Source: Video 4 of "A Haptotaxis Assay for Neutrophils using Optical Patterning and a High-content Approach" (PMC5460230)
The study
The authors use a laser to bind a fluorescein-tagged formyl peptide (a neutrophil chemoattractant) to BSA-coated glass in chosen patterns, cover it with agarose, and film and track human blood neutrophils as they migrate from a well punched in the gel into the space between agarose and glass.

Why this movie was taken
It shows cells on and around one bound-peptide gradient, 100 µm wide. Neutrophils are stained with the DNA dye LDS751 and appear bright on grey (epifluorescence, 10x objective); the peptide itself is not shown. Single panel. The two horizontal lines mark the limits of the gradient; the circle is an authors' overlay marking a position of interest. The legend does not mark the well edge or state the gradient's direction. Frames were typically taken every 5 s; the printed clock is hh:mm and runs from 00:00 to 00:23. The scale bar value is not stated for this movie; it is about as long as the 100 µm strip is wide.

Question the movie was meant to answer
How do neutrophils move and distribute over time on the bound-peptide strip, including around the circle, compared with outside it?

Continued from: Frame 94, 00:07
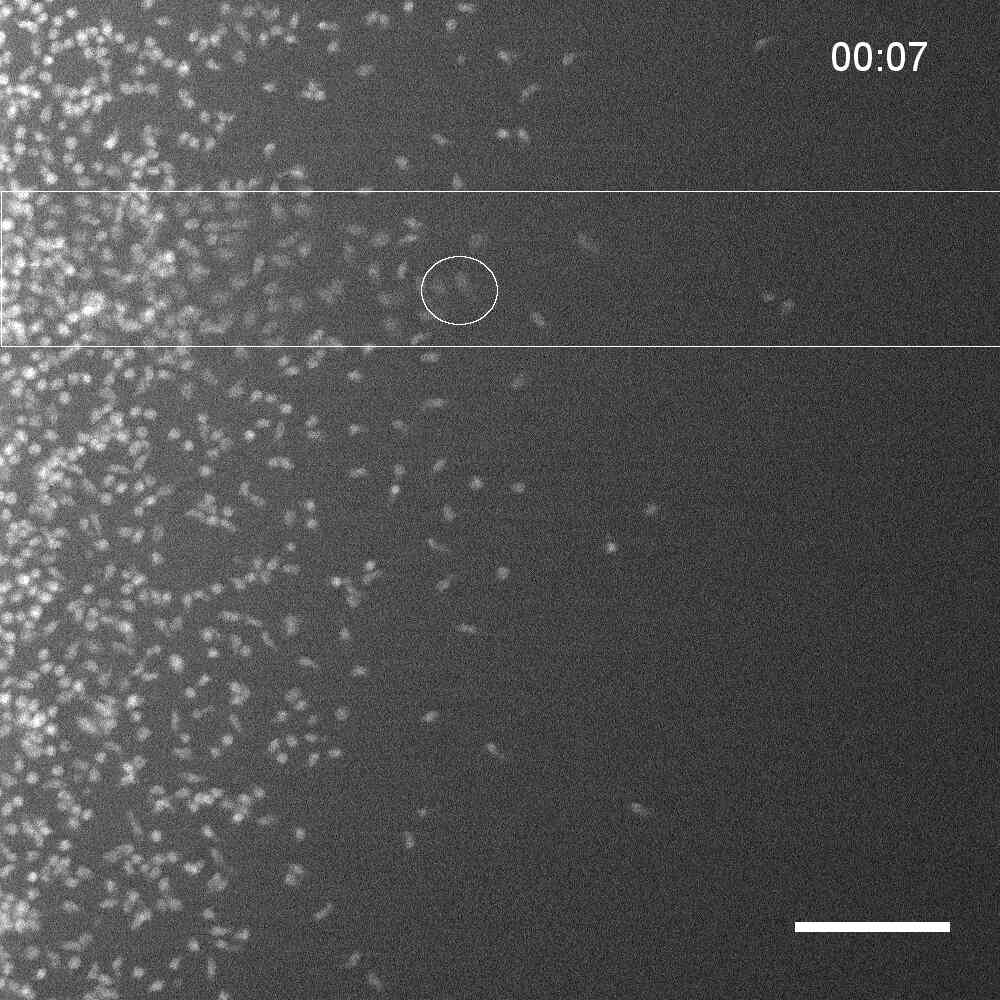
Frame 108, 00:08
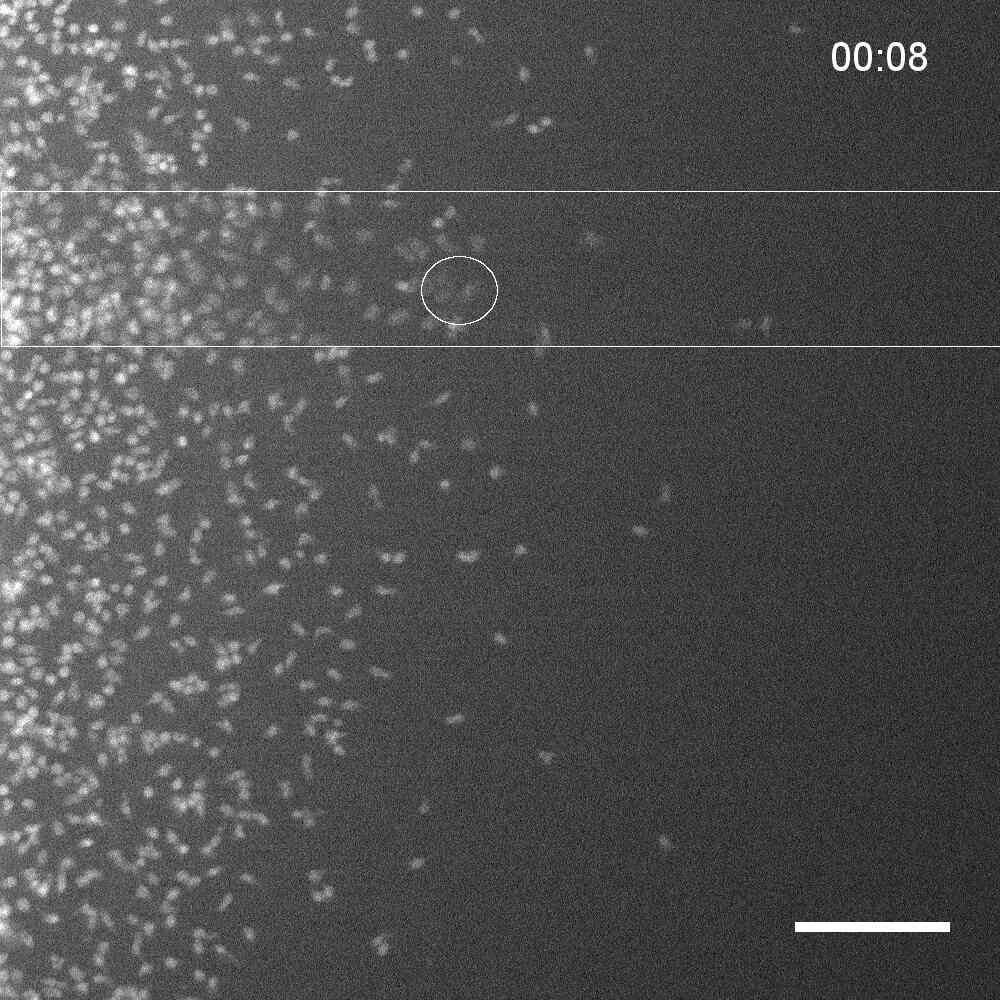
The neutrophils on the strip are building a loose group around the circle, and they now appear to be heading for it as well as leaving slowly. Over the last few minutes, strip cells lying between the circle and either border have closed on it at a net rate of about 7 µm per minute, whereas cells in the same position nearer the source barely converge. Only a few cells contribute, but inward movement from both sides fits mutual attraction, perhaps through LTB4, better than slow escape alone. Both cells inside the circle stay, shifting less than about 8 µm, while two now sit on its lower rim. Two compact, brighter cells lie near the upper border, one probably just come in from outside, and the broad cells above the circle barely move. This compact-to-broad contrast would fit cells spreading after contacting peptide, though these two have yet to show it.

The two farthest strip pioneers reverse together, steadily travelling about 18 to 24 µm back toward the crowd and the lower border. Shared peptide cues, mutual signalling or coincidence could explain this. The broad outermost cell gains only about 5 µm, and another lies drawn out across the lower border.

Outside, leading cells cover about 15 to 35 µm, mostly outward, and an arc of cells around a clearing breaks up, so any alignment there was temporary. The contrast in advance across the border is growing.

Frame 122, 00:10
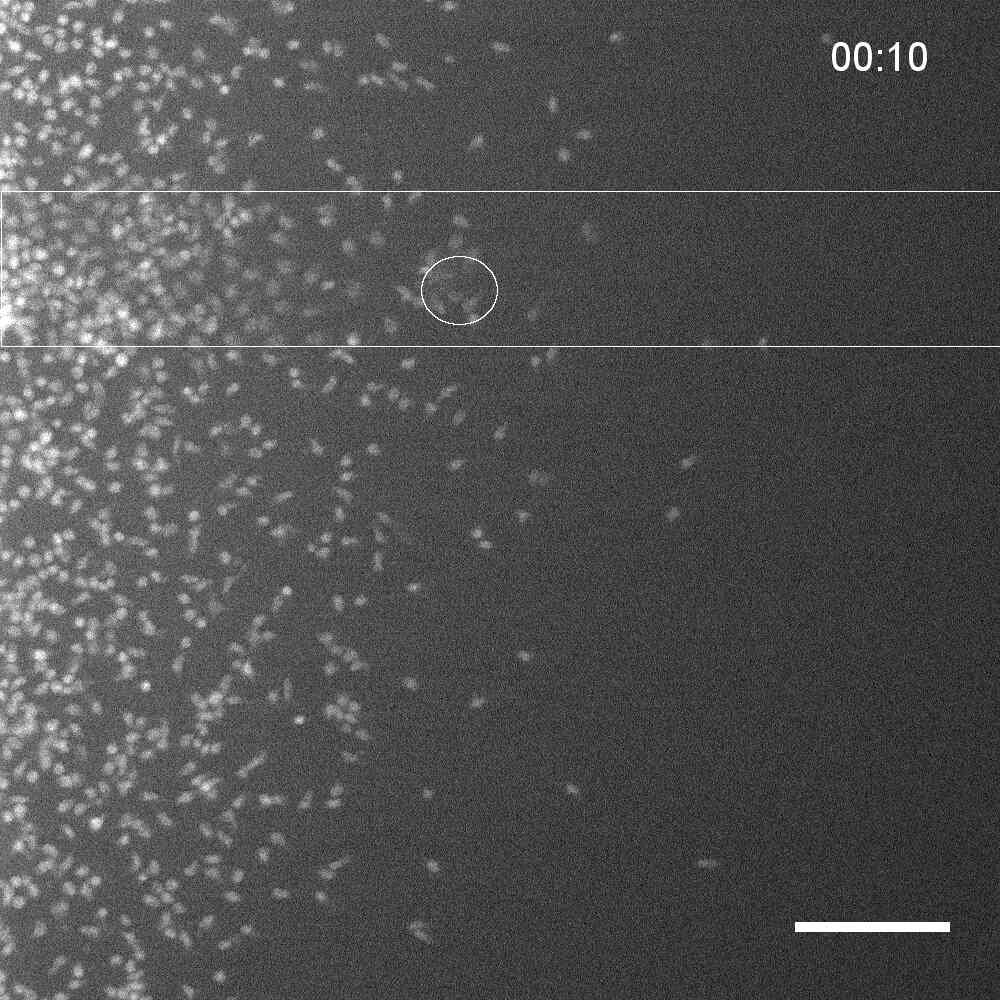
The neutrophils around the circle keep gathering. Both cells inside appear to stay, the lower-rim pair moves in to make about four, and two more reach the crowd-side rim. Few leave, and several recruits keep bending toward the circle from the crowd side and from both borders, so directed approach and slowed escape probably act together. The outermost broad cell shifts under 5 µm, while leaders outside cover about 18 to 30 µm, mostly outward.

The two farthest strip pioneers reach the lower border, one travelling about 26 µm back toward the crowd; whether the edge will hold them there cannot yet be told. The drawn-out "cell" at that border was possibly two, since a dim cell now lies inside and others just outside.

More cells also collect just below the strip near the circle, and one leading pioneer outside angles toward the strip. Bound peptide cannot be sensed before contact, so a secreted relay such as leukotriene B4, or peptide shed from the glass, might draw them; random drift is not excluded. A tight knot also forms well outside, so clustering alone does not require peptide.

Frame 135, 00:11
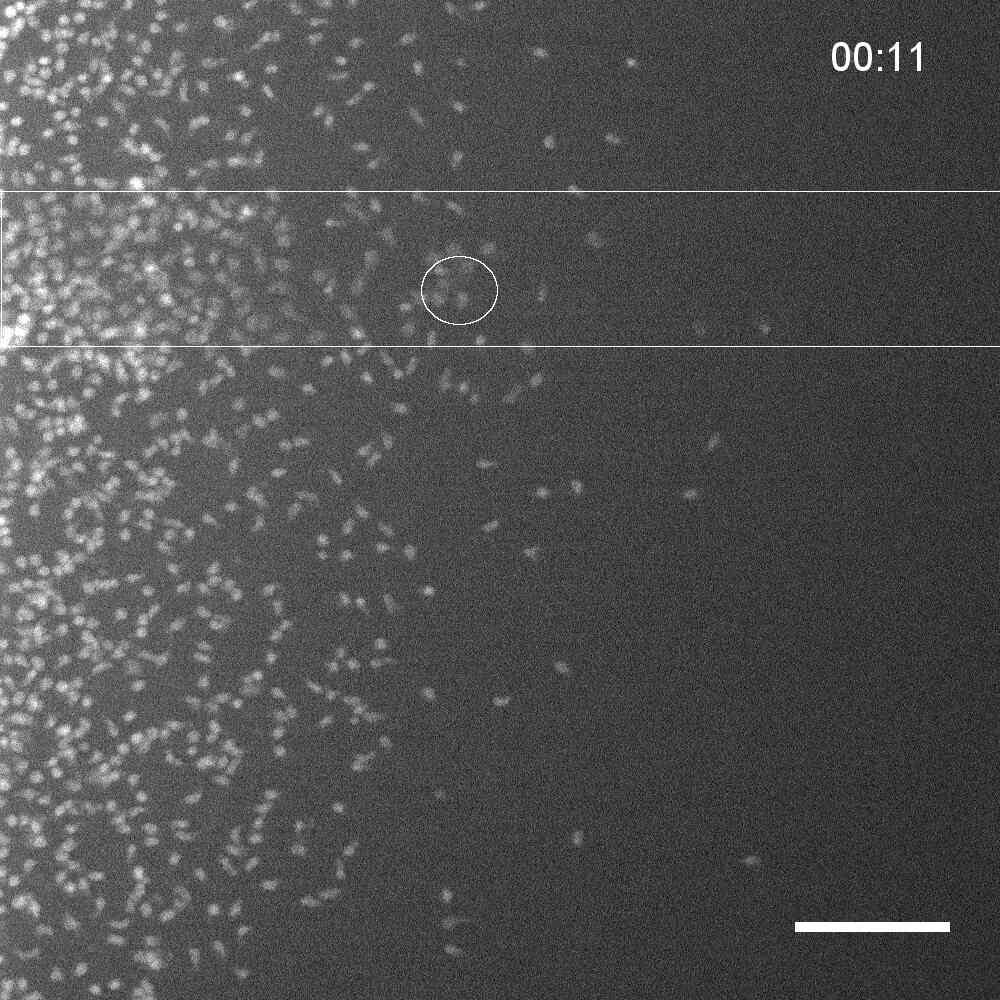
The neutrophils around the circle hold as a spaced group: about four remain inside, three lie along its upper rim, and others gather on its crowd side and near the lower border. Cells inside mostly shuffle, as slow escape predicts, but strip cells beside the circle still step toward it from both border sides, so the group is being fed as well as held. Nearer the source, broad, dim cells pack the strip more densely than the neighbouring flanks at the same distance, yet their front barely advances, so peptide-dependent adhesion is probably slowing exit on a larger scale too.

The two farthest strip pioneers turn at the lower border and move about 8 µm back inside. Loss of FPR1 contact at the edge could favour such turns, though chance could as well.

Another cell travels about 23 µm to the upper border. Leaders outside cover about 15 to 31 µm; the two nearest the strip angle toward it while still advancing, but others go straight out or sideways, so long-range attraction remains unproven.

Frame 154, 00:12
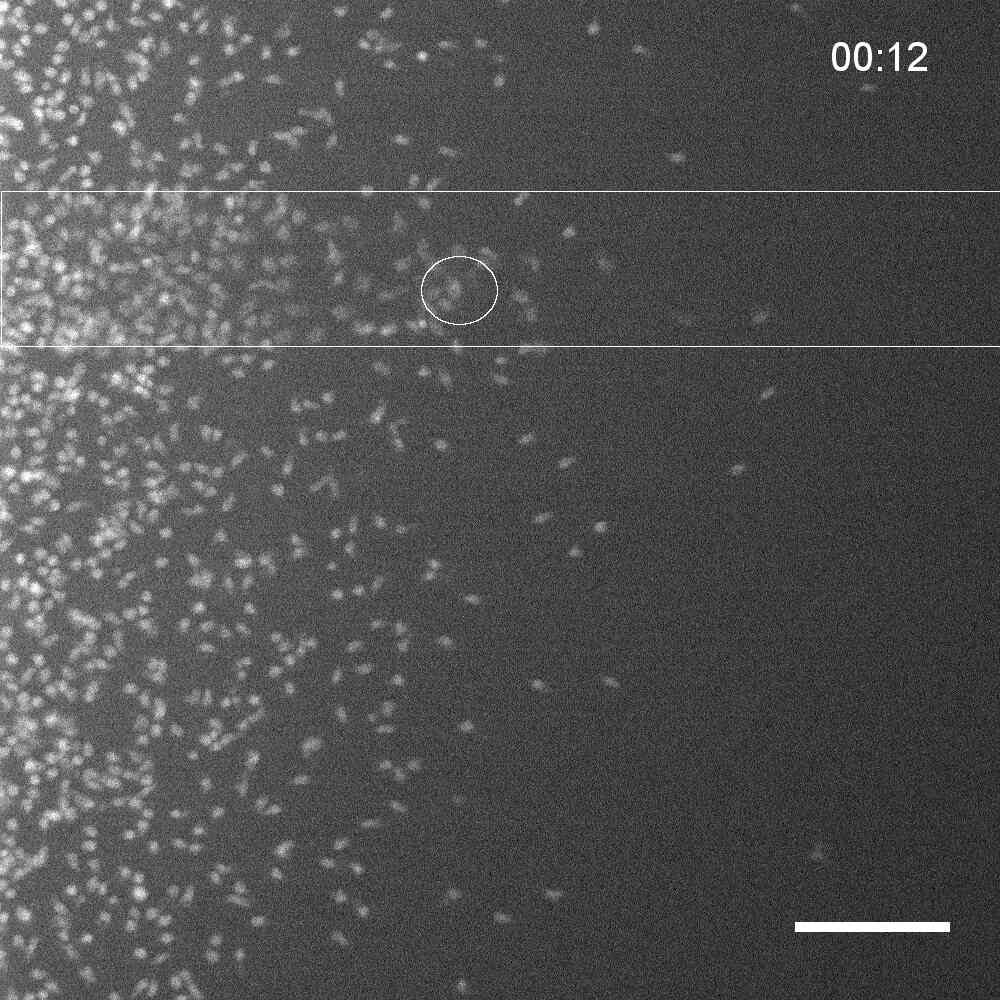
The neutrophils in the group around the circle still linger, but the group is now also extending to the far side. About three or four dim, broad cells remain inside, a short file of cells reaches the crowd-side rim low in the strip, and three cells now sit just beyond where there was one. Some of these could be escapees, so peptide-dependent adhesion probably delays cells rather than traps them. Farther along, one cell appears to enter across the upper border, about 27 µm, so side entry still feeds the strip.

The two farthest strip cells move only about 7 to 10 µm, slightly back toward the crowd. Meanwhile leaders outside cover about 25 to 46 µm, widening the contrast in advance. The two nearest the lower border keep angling toward the strip, and a leader above it drifts the same way. That persistence modestly strengthens the case for a diffusible cue, such as secreted leukotriene B4 or shed peptide, although other outside cells turn away and persistent walks could still explain a few tracks.

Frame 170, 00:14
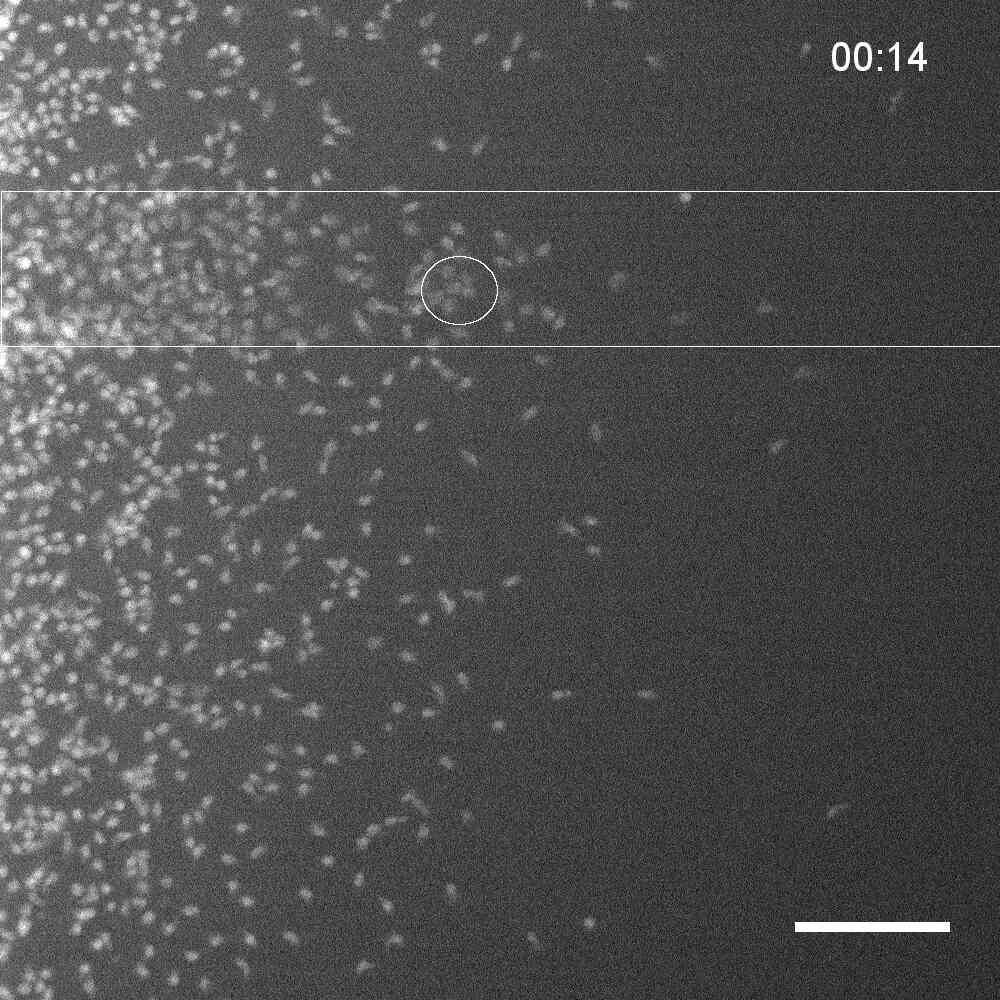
The neutrophil group around the circle is now growing on every side, and side entry is probably adding to slow escape. About five or six dim, broad cells occupy the circle, up from three or four, and the loose cluster just beyond it has roughly doubled. Some of these are probably cells from the circle or borders; no common lengthwise heading is apparent.

Outside the lower border, several cells line up in a diagonal file pointing toward the strip near the circle. Such streaming could reflect LTB4 relay or cells following one another, and other files here form and dissolve without reaching peptide. The leader above the strip turns about 26 µm across the border into it, and the two lower leaders cover 25 to 30 µm while still converging. This strengthens the case for an attractant felt beyond the strip, though other outside cells still turn away.

The two farthest strip cells move under about 8 µm, consistent with adhesive slowing.

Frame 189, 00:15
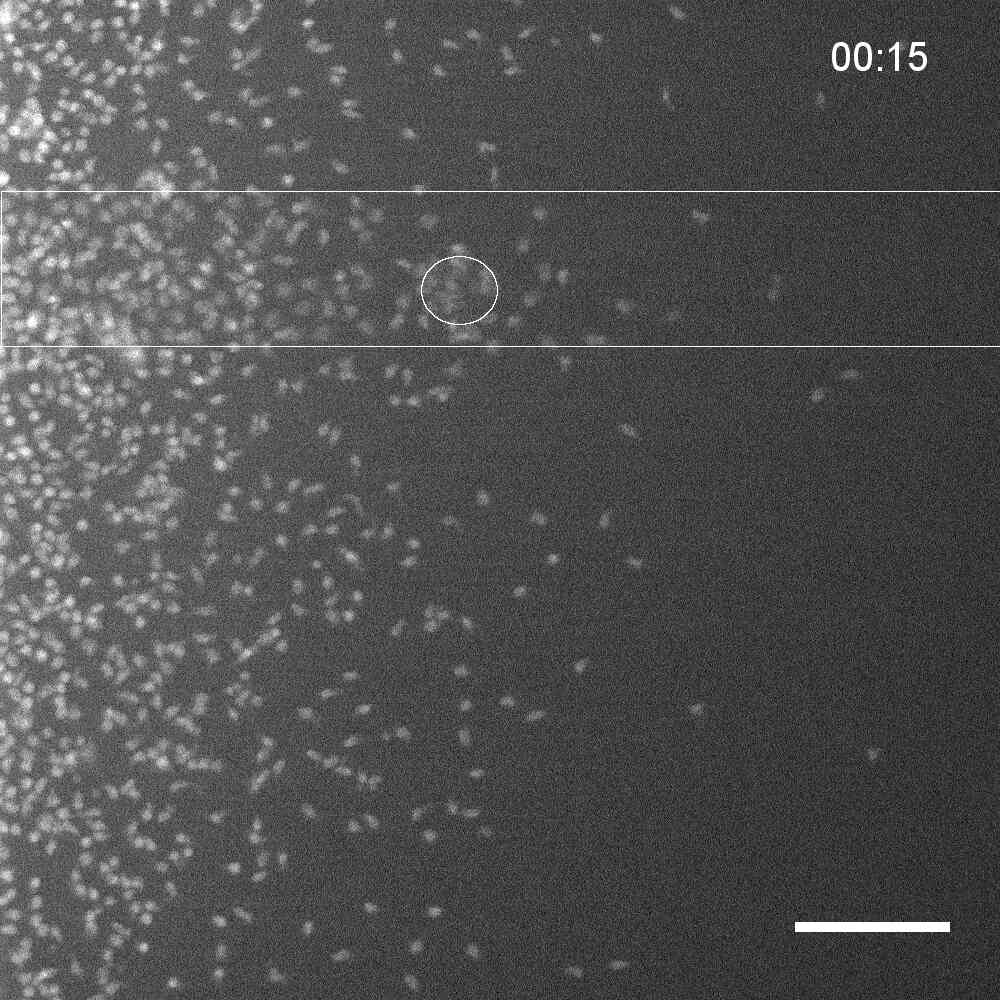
The neutrophils around the circle are still accumulating: about seven dim, broad cells now lie inside, up from five or six, while the cluster beyond it loosens without a common heading. Cells on the strip travel only about 4 µm per minute, against about 10 outside, so retention keeps what side entry supplies.

Several outside cells now bend toward the strip from opposite sides. Above it, one moves about 20 µm to just short of the border near the circle, and two farther pioneers turn inward; below, one leader converges by about 40 µm and another seems to reach the border. Such two-sided convergence makes drift in one direction unlikely and favours a diffusible cue, probably shed peptide or secreted LTB4. However, the other lower leader runs 29 µm parallel to the strip, and the diagonal file dissolves into a loose group without clear entry.

The recent entrant moves about 16 µm deeper, while the two farthest strip cells shift only about 5 and 12 µm.

Nearer the source, a tight knot forms at the upper border. Similar knots off the strip suggest cell-to-cell attraction that does not require bound peptide.

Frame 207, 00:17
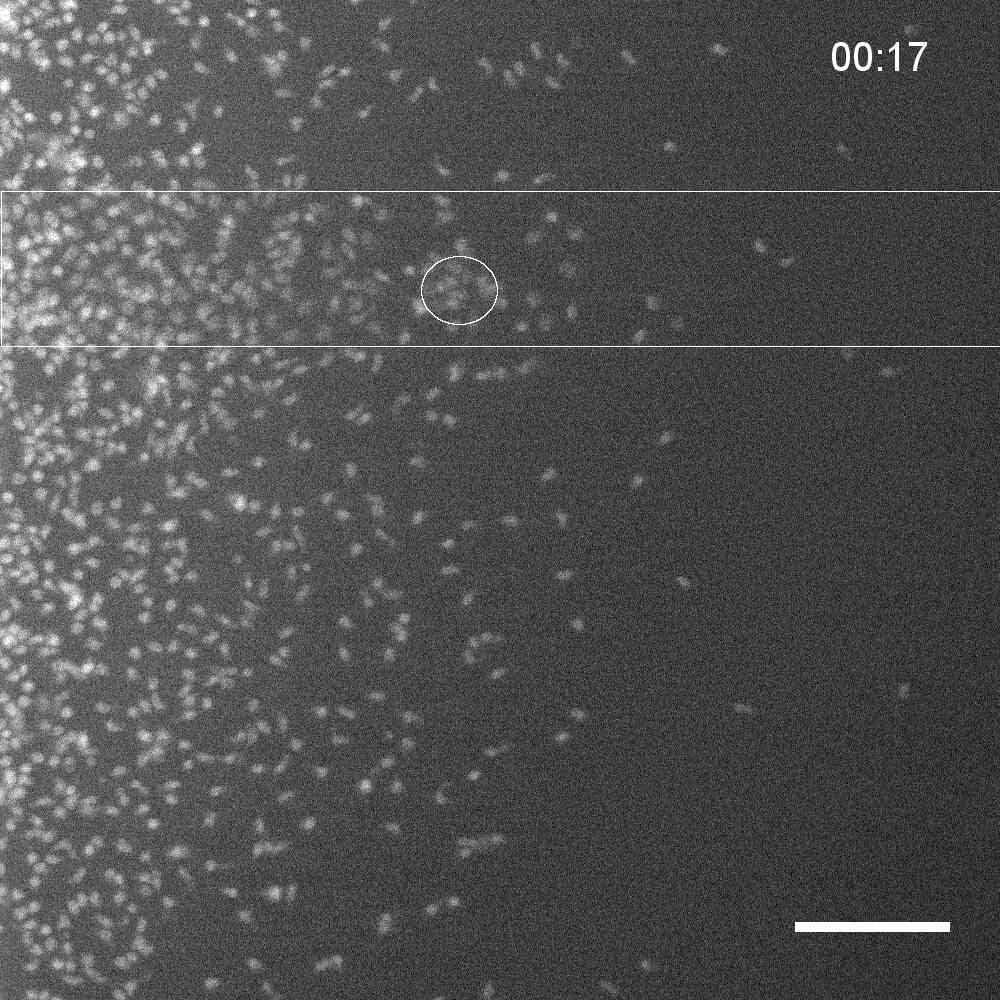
The outside neutrophils are now converging on the strip from both flanks, well ahead of the main front, which strengthens the case for a diffusible cue such as shed peptide or LTB4. Above it, the two far pioneers turn sharply and travel about 30 and 37 µm toward it. Below, one leader covers about 35 µm to the border and two others bend inward, one by about 45 µm from far outside. The bias is not universal: others below run 24 to 33 µm straight out, roughly parallel to the strip.

Within the strip, the cell that recently entered from above travels about 43 µm outward and inward, while a farther cell moves about 18 µm; they end roughly 20 µm apart, perhaps by mutual attraction. Such a run shows that peptide contact does not slow every cell.

Around the circle, about nine dim, broad cells now lie inside, two or so more than before, consistent with continued recruitment and retention. A file below now lies alongside the border without clear entry, and the knot at the upper border has dispersed, so these contacts are temporary.

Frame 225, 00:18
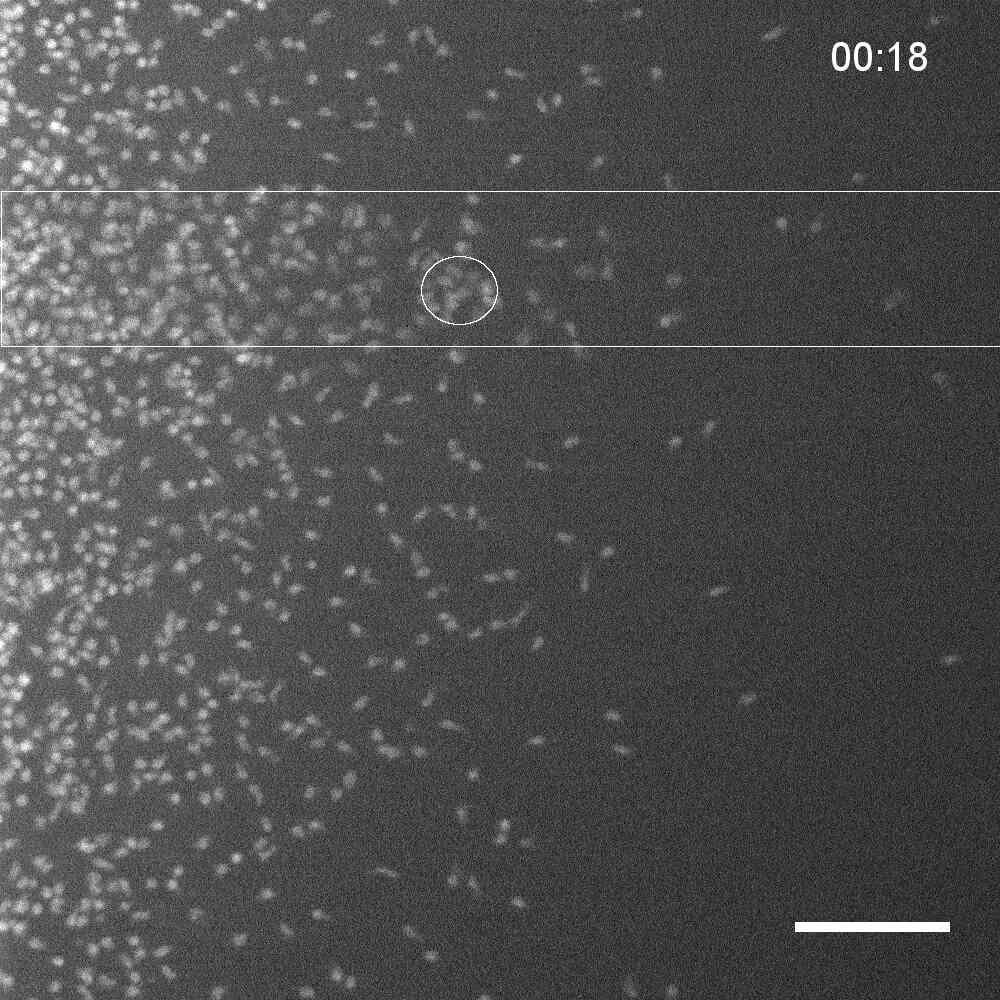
The neutrophils converging from outside continue to enter the strip, and capture there probably combines distant attraction with local retention. The leader at the lower border crosses in and travels about 44 µm outward and inward, looking dimmer as it does so, which fits spreading on peptide. Above, both far pioneers gain another 20 µm or so, stopping just short of the border. Below, three more angle toward the strip by roughly 26 to 36 µm, while another runs 34 µm parallel to it, so the bias remains incomplete.

Near the crowd, the flank just above the upper border has thinned while the strip beside it stays packed, as expected if neighbours cross in and leave slowly.

The two far strip cells meet, then separate while both heading toward the upper border and outward, so their contact was brief. Around the circle, about nine or ten dim, broad cells lie inside, and a short file links them to the upper border. The file outside the lower border has broken up, with one cell reaching the edge.

